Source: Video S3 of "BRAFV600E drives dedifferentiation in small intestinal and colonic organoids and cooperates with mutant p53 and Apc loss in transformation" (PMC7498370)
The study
The authors grow organoids in Matrigel from intestinal crypts of genetically engineered mice. Adding 4-hydroxytamoxifen (4-HT) activates a Cre recombinase in the gut epithelium, which switches on mutant BRAF (V600E), mutant p53 (R172H), deletion of Apc (a brake on WNT signalling), or combinations of these.

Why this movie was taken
It compares colonic organoids of four genotypes after induction. Columns, left to right, are labelled V600E,p53mut; APCloss; V600E,APCloss; and V600E,p53mut,APCloss. The top row is bright field; the bottom row is fluorescence of the same fields. The fluorescence is the mTOM/mGFP Cre reporter: cells carry red membrane tdTomato before Cre recombination and switch to green membrane GFP after it; red and green together look yellow. Images were taken every 1 h during days 2-5 after induction, about 70 time points. Scale bars 250 µm. The JuLI Stage logo belongs to the imaging system.

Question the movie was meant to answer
How do the size, shape, integrity and reporter colour of colonic organoids of each genotype behave over the days after induction?

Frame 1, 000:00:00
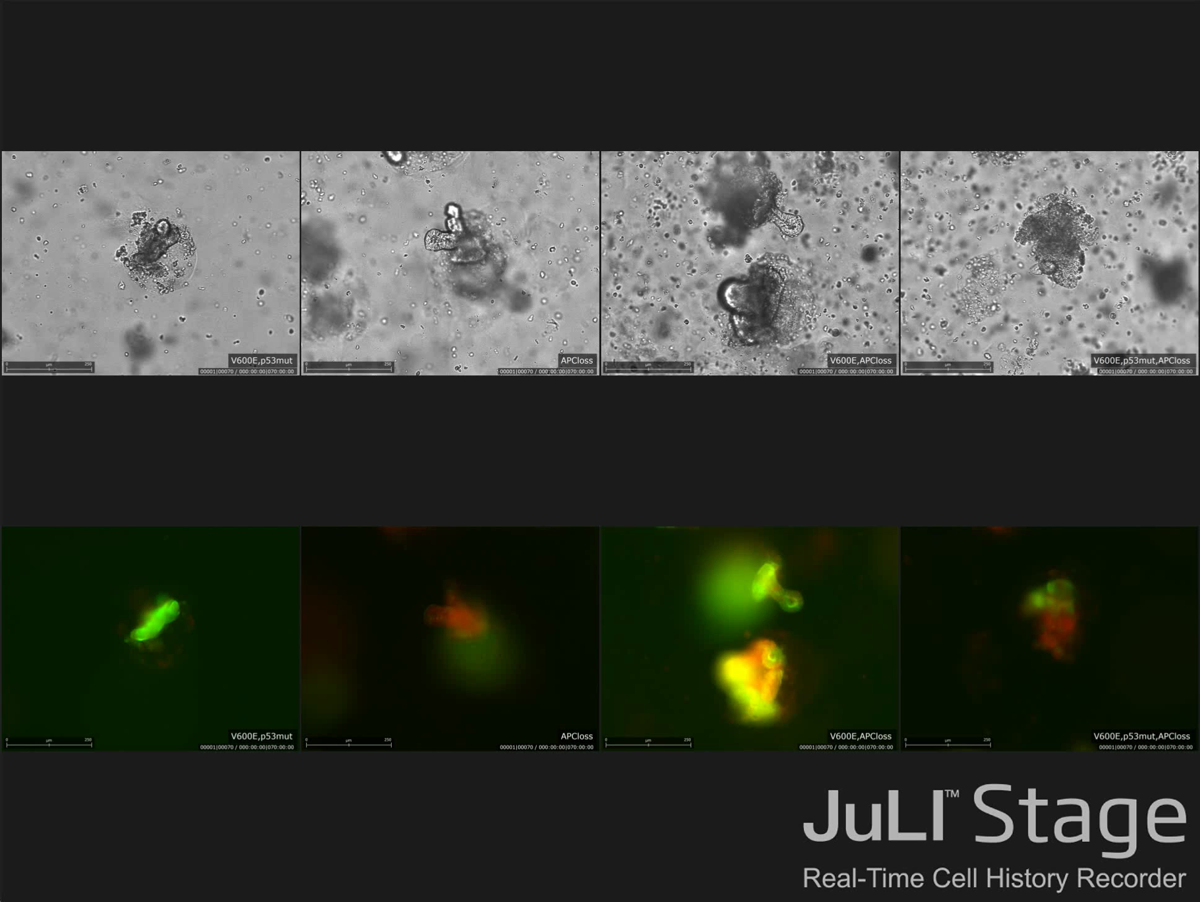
Each colonic organoid is a closed epithelium, one cell thick, around a lumen. Normally, WNT-dependent stem cells in crypt-like buds divide, while their daughters differentiate, die and are shed. APC restrains this programme by promoting β-catenin destruction, so its loss should keep cells proliferating without a WNT cue. BRAF V600E drives MAPK signalling, which can push growth but also differentiation or stress arrest, and mutant p53 may weaken that arrest. The experiment asks which combinations keep an epithelium growing and intact.

Two days after induction, recombination is uneven. The small V600E,p53mut organoid is almost wholly GFP-positive, so most of its living cells have undergone Cre recombination. The focused APC-loss organoid keeps short, smooth-walled buds but carries mainly tdTomato, with a GFP-positive body out of focus behind it. In V600E,APCloss, a budded organoid is mostly GFP-positive, while its larger neighbour carries both markers, through mosaicism, overlapping cells or tdTomato lingering after recombination. The triple mutant is a ragged, granular mass with a GFP-rich and a tdTomato-rich region and only a small ring-like hollow near its lower edge, perhaps a surviving lumen. Granular material around several organoids is probably dead, shed cells, so loss is already under way. The reporter marks Cre activity; it does not prove that every target allele recombined.

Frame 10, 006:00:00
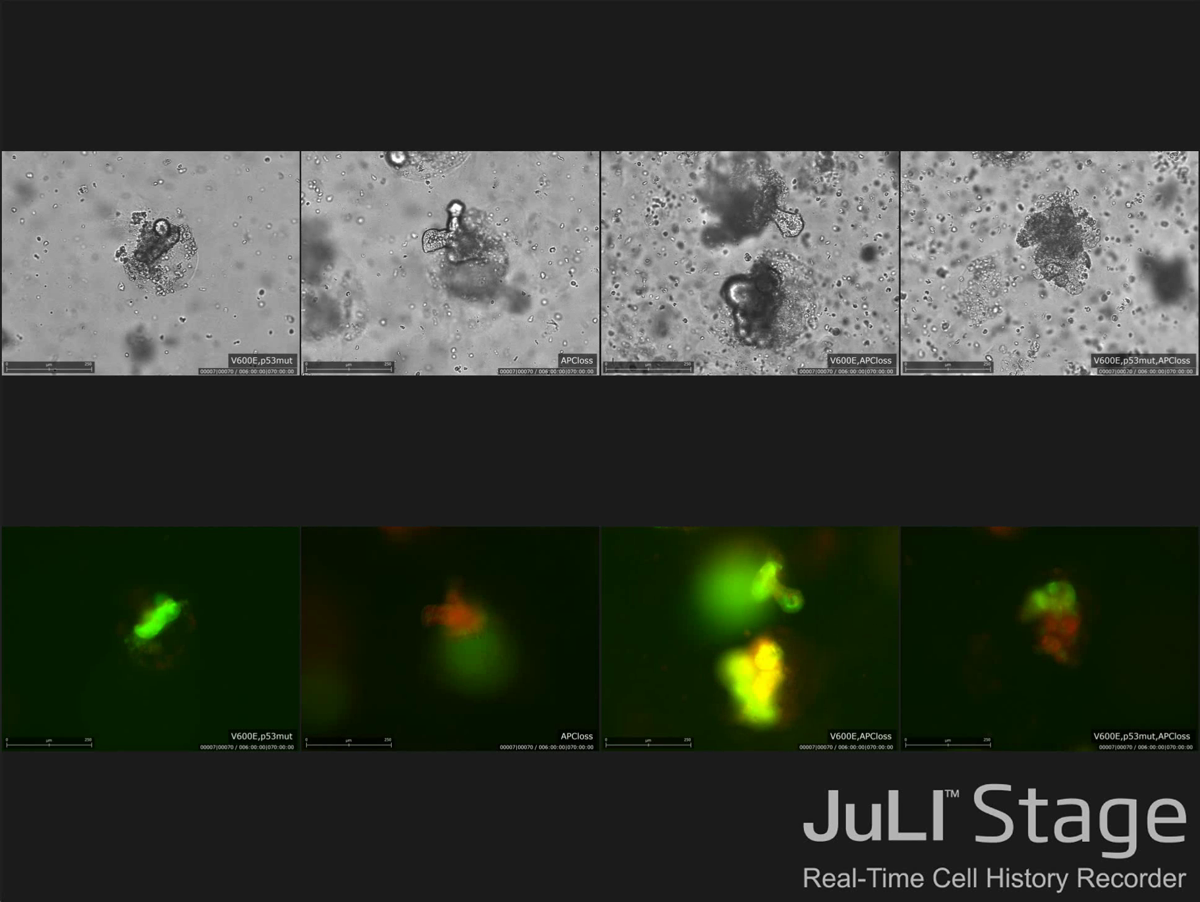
The larger V600E,APCloss organoid draws in one side, the clearest change in six hours. The thin wall beside its granular debris retreats by roughly 25 µm, and the dark body narrows by about a tenth, within about five hours, while the opposite lobe keeps its smooth, bright edge. This is a local retraction rather than collapse of the whole organoid. The GFP-ringed bud and tdTomato-rich region come together into a compact patch carrying both markers. The change seems too quick for growth or gradual cell loss; one lumen has probably lost fluid through a leak, or that stretch of epithelium has contracted by actomyosin, though rotation or a focus shift could contribute. The stronger overlap of markers may therefore reflect stacked cells rather than new recombination.

The APC-loss organoid keeps its buds and its tdTomato, while the GFP-positive body behind it brightens modestly. That would fit GFP still accumulating after Cre switching, although focus could also explain it. V600E,p53mut and the triple mutant barely change in size or reporter pattern, so no genotype yet shows clear net growth.

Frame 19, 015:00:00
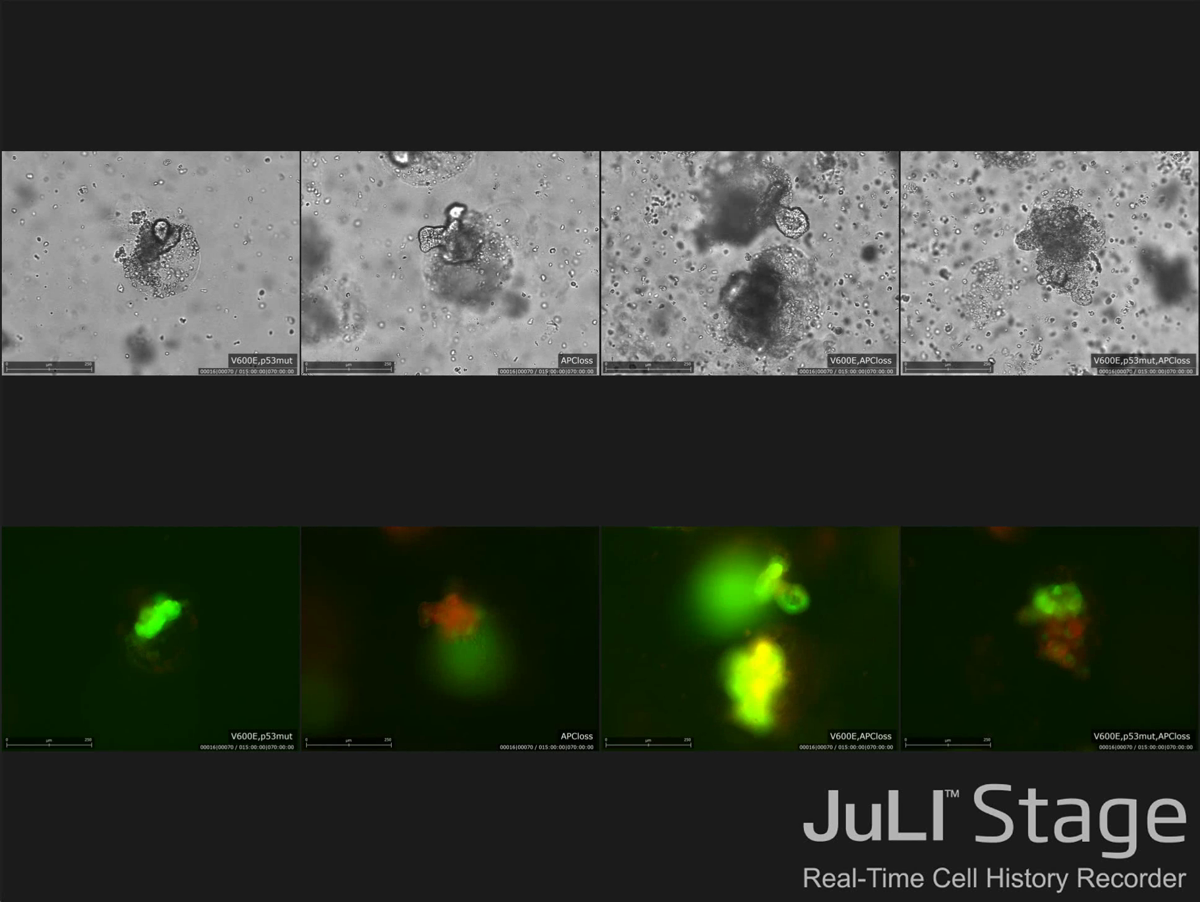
The smaller V600E,APCloss organoid turns its elongated bud into a rounder, larger vesicle. A distinct GFP-positive wall surrounds a widening dark centre, the neck shortens, and the diameter rises from roughly 70 to 85 µm. Recombined cells there hold together as a sealed sheet, and fluid pumped into the lumen would explain both rounding and swelling. Its larger neighbour recovers the width it lost, so the earlier retraction was temporary, but its smooth, bright edge fades and granular material at its margin is more obvious. That fits a deteriorating or thickening epithelium, though focus also contributes. Its tdTomato-rich patch now blends into the GFP signal, through old reporter turning over or cells shifting.

The triple mutant begins to enlarge: a protrusion at its lower edge rounds up into a small, pale-walled vesicle, while GFP-positive cells above outline a small dark gap, possibly a lumen reforming. Weak GFP patches also appear within the tdTomato-rich part, so that region is not purely unrecombined.

The APC-loss organoid holds its upright bud at nearly the same height and remains mostly tdTomato-positive, with GFP only faintly outlining its side bud. V600E,p53mut remains GFP-positive without clear growth.

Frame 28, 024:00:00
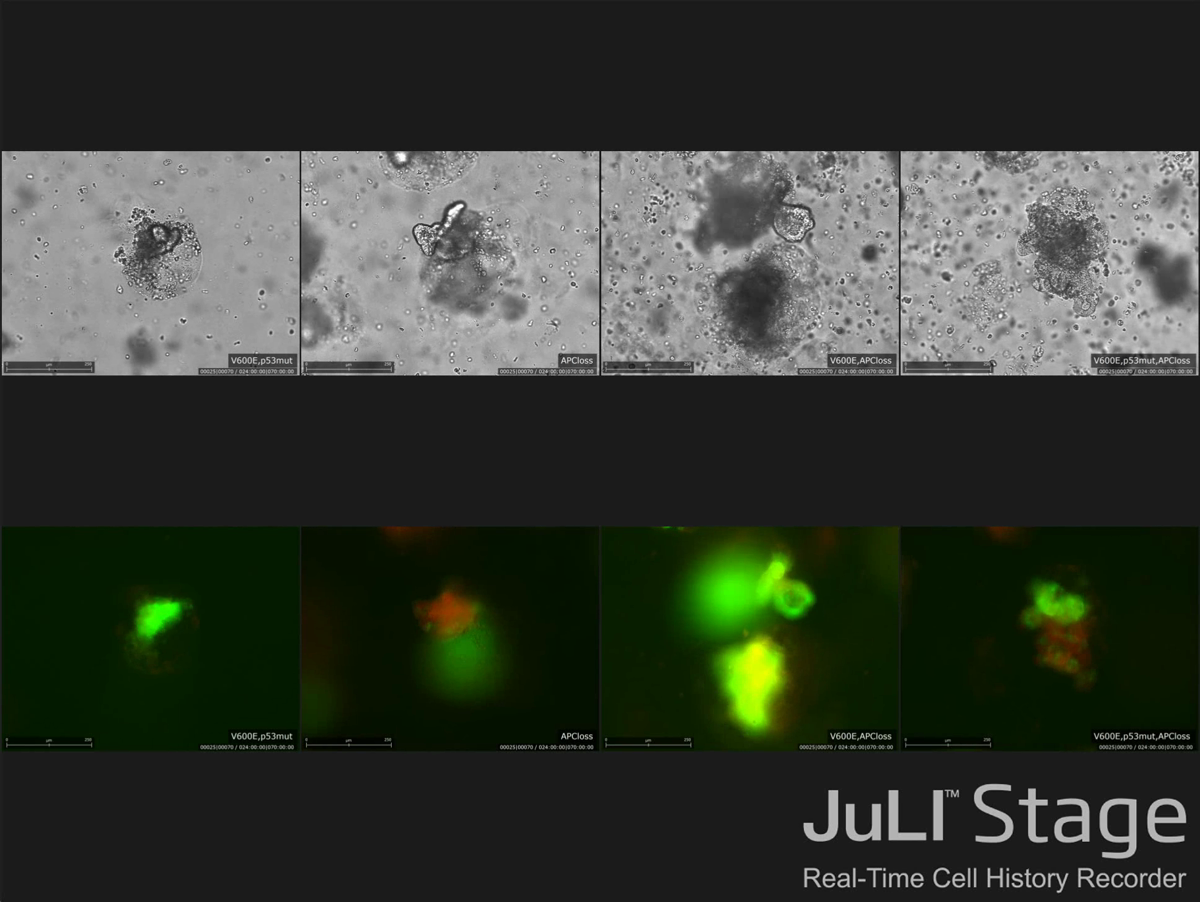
The recombined V600E,APCloss vesicle keeps inflating. Its GFP-positive wall stays continuous while the dark lumen inside it widens steadily, adding roughly a fifth to a quarter to its diameter and reaching about 105 µm. A sealed epithelium can do this by pumping ions inward so that water follows. Cell division may add wall area, but stretching alone could also account for it. A small bulge at its outer edge shows that the wall no longer expands quite evenly.

The larger neighbour loses its sharp outline as its dark body broadens and blurs, and its mixed signal shifts from tdTomato toward GFP. Old tdTomato is probably being diluted or degraded in cells that recombined earlier, though loss of tdTomato-positive cells would look similar.

The APC-loss organoid keeps both buds, its upper one now longer and more slanted, and stays mostly tdTomato-positive; a few discrete GFP patches appear along its margin, so some focused cells have probably recombined. In the triple mutant, GFP-positive cells gather into rounded lobes. The tdTomato-rich part dims slightly but does not shrink, and GFP patches brighten inside it, which fits reporter switching better than selective loss of unrecombined cells. The lower vesicle remains walled and opens a clearer lumen. V600E,p53mut becomes slightly more compact, without growth.

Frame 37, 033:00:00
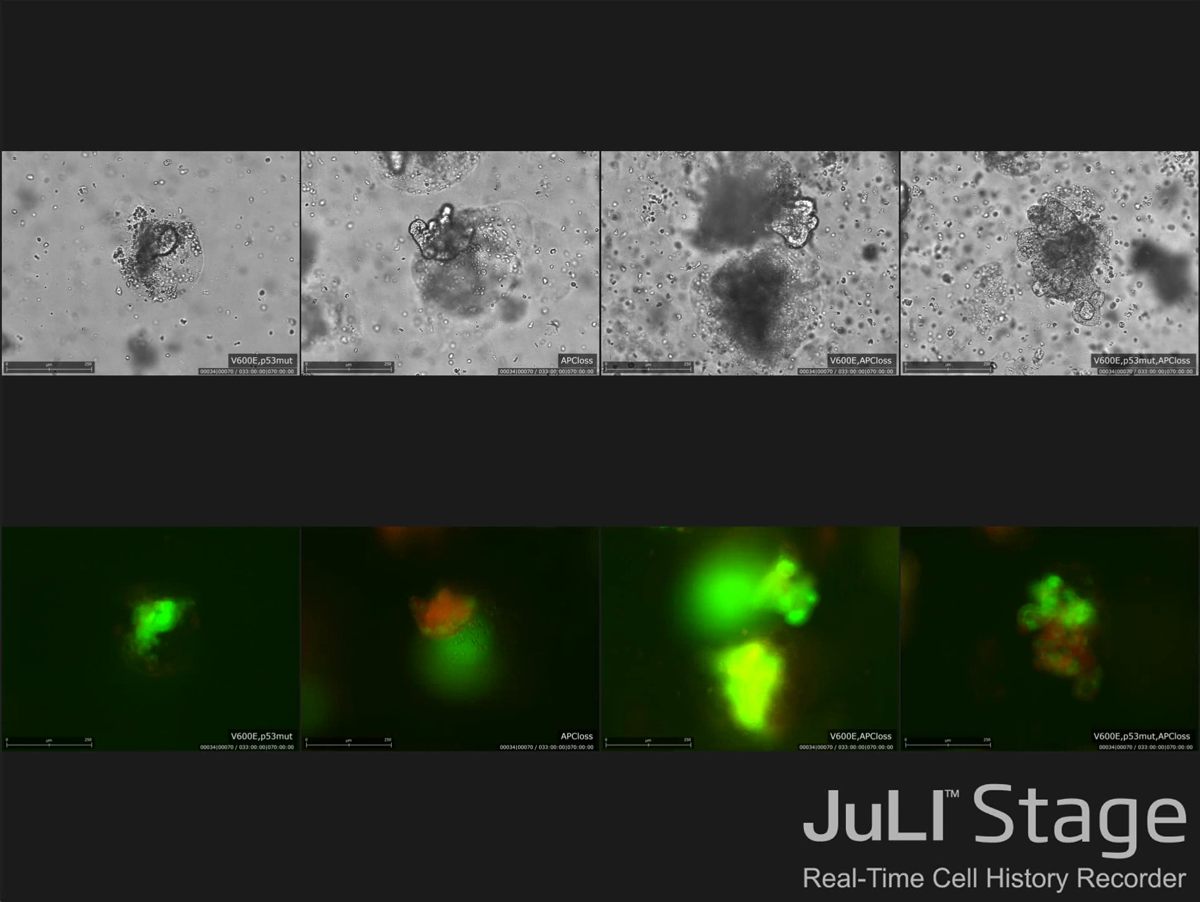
The V600E,APCloss vesicle changes from inflation to budding. Lobes begin on its outer wall by about 27 h, and by about 30 h the single rounded lumen is giving way to three or so bulges that lengthen to 33 h. The whole outline keeps spreading, so this is growth into a lobed shape rather than collapse. Uneven proliferation or wall contraction could bend the sheet outward; a modest drop in lumen pressure would help, as in pancreatic organoids, where low pressure with high proliferation gives complex lumens (PMC12807866). Its GFP-positive cells remain joined. The larger neighbour stays dense and edgeless, though its dark mass continues to broaden.

The triple mutant is organising into several small epithelial units: its GFP-positive lobes become more separate, and the vesicle at its lower edge gains a thicker wall, a larger lumen and a second small vesicle beside it. Rounded outlines also appear in the tdTomato-rich part, so organisation is not limited to the GFP-rich cells.

V600E,p53mut remodels its epithelium: its two adjoining lumens merge into one oval vesicle between about 24 and 30 h. GFP-positive material also extends into the granular tail beside it, probably shed recombined cells.

The APC-loss organoid adds short buds between its two older ones while largely retaining tdTomato, which points to reshaping with slight growth.

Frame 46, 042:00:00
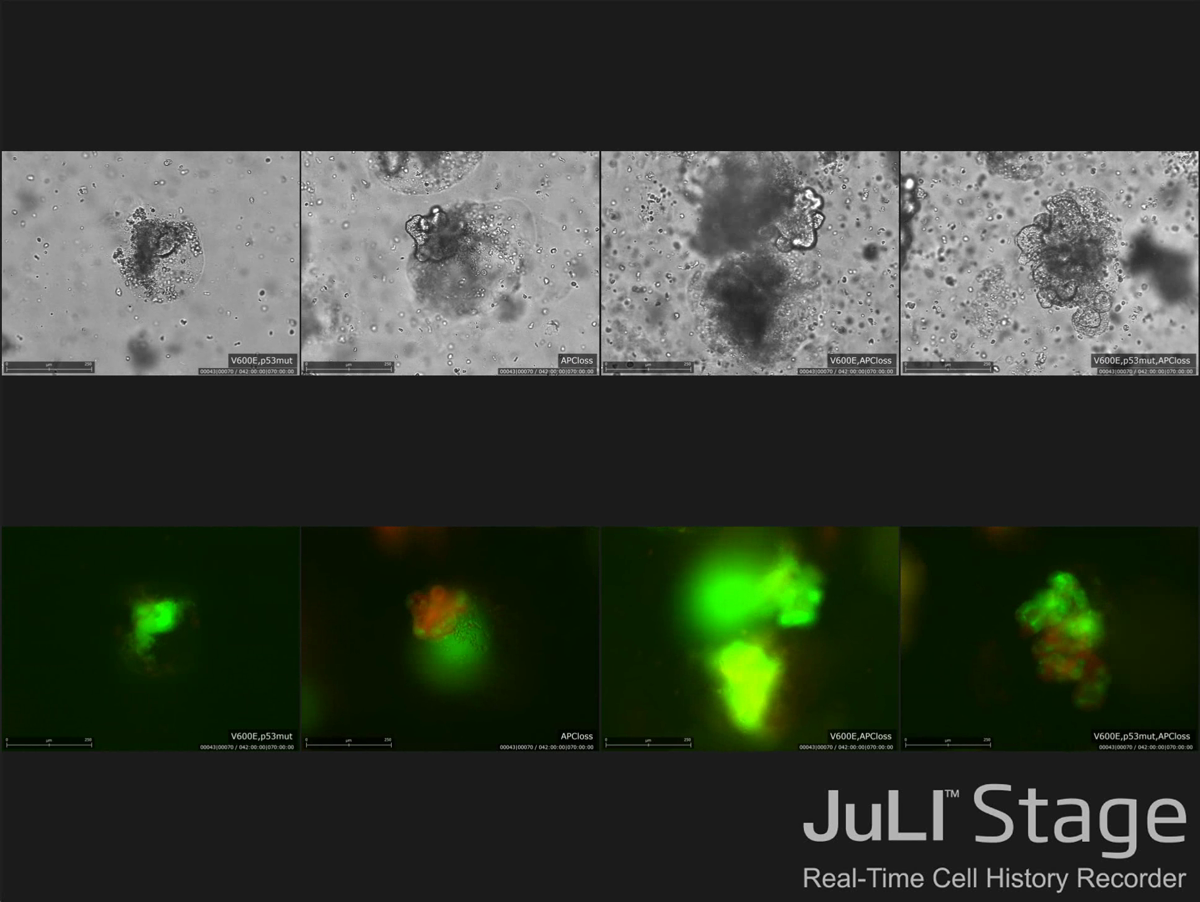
The triple mutant is now the clearest case of epithelial expansion. Several small units swell gradually over the nine hours, so smooth, thin-walled lobes push out around most of the margin that was granular before. GFP outlines darker centres, as expected of recombined cells forming sheets around separate lumens. Fluid pumped into sealed lumens probably drives the swelling, with division possibly adding wall area. The lower, mixed-signal vesicle enlarges too, and lobes also persist in the tdTomato-rich part, so expansion is not clearly confined to recombined cells.

The lobed V600E,APCloss organoid also grows. It does not return to one round vesicle; its GFP-positive buds lengthen and broaden, and a new rounded bud emerges at its inner lower edge, making a stable budded architecture more likely than a passing buckle. Its larger neighbour stays dense, without a smooth edge.

The APC-loss organoid gathers its irregular buds into a rounder, lobed cluster. It is still mostly tdTomato-positive, but GFP strengthens along its margin and the cluster spreads by roughly a tenth. V600E,p53mut stays small and GFP-positive; granular cells build up around its vesicle and the once sharp wall fades, which fits shedding or partial loss of epithelial integrity, though focus could contribute.

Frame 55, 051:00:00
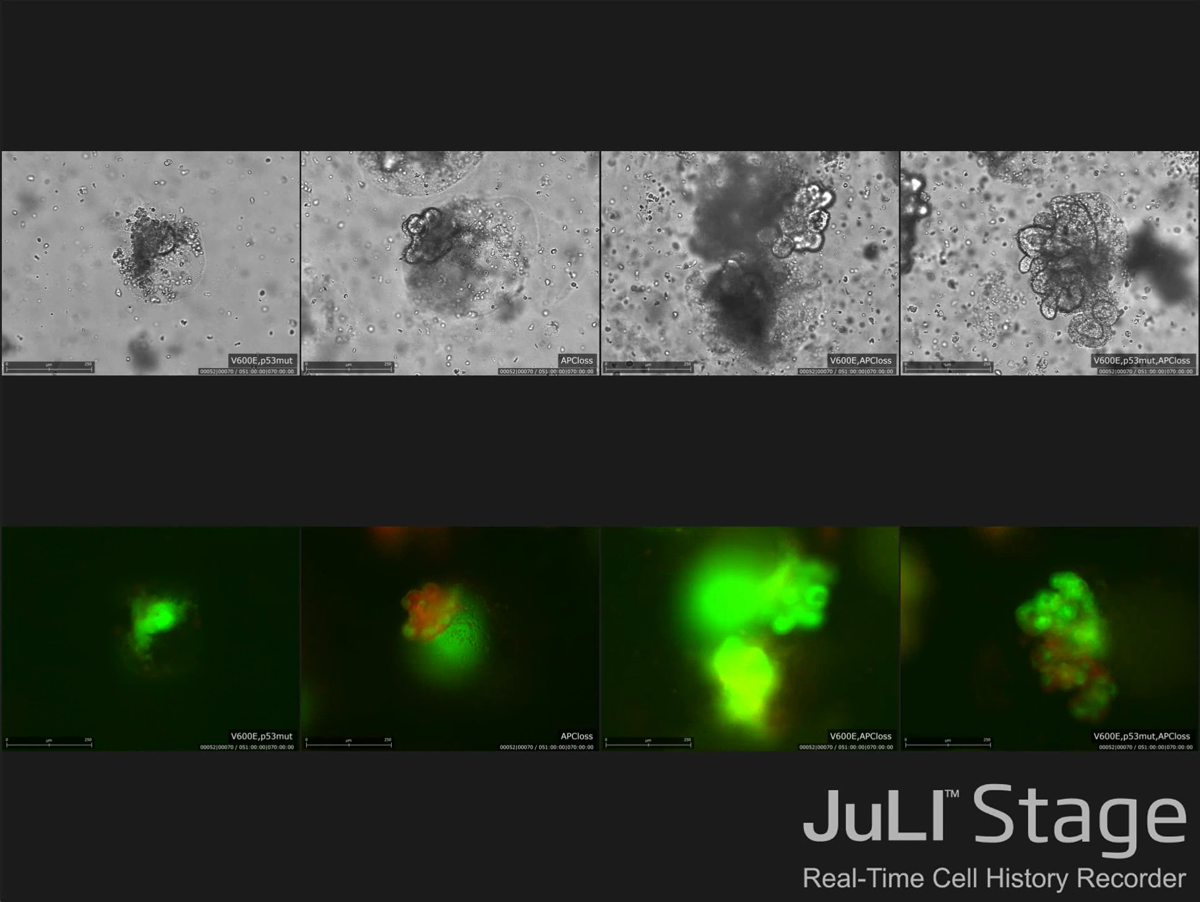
The triple mutant keeps its epithelial units sealed and growing: over nine hours its lobes widen gradually into clear, thin-walled petals, and the lower vesicle enlarges. GFP-lined rings around dark centres sharpen, so recombined cells are maintaining many separate lumens. The lower lobes now carry relatively more GFP and less tdTomato, as expected if reporter inherited from before recombination is being diluted or degraded, though replacement by recombined cells is possible.

The smaller V600E,APCloss organoid expands steadily through the interval. Its upper bud splits into two, the middle bud opens a distinct GFP-lined lumen, and the inner lower bud swells into a thin-walled vesicle. This supports a stable budded architecture, probably through local division and fluid secretion. Its dense neighbour gains rounded outlines along its upper edge, so surviving epithelium may be reorganising there; rotation or focus could look similar.

The APC-loss organoid resolves into fewer, rounder lobes. They remain rich in tdTomato and spread modestly, while several marginal patches carry GFP. V600E,p53mut remains small and GFP-positive, with its wall still blurred and embedded in granular cells, so there is no sign of epithelial recovery.

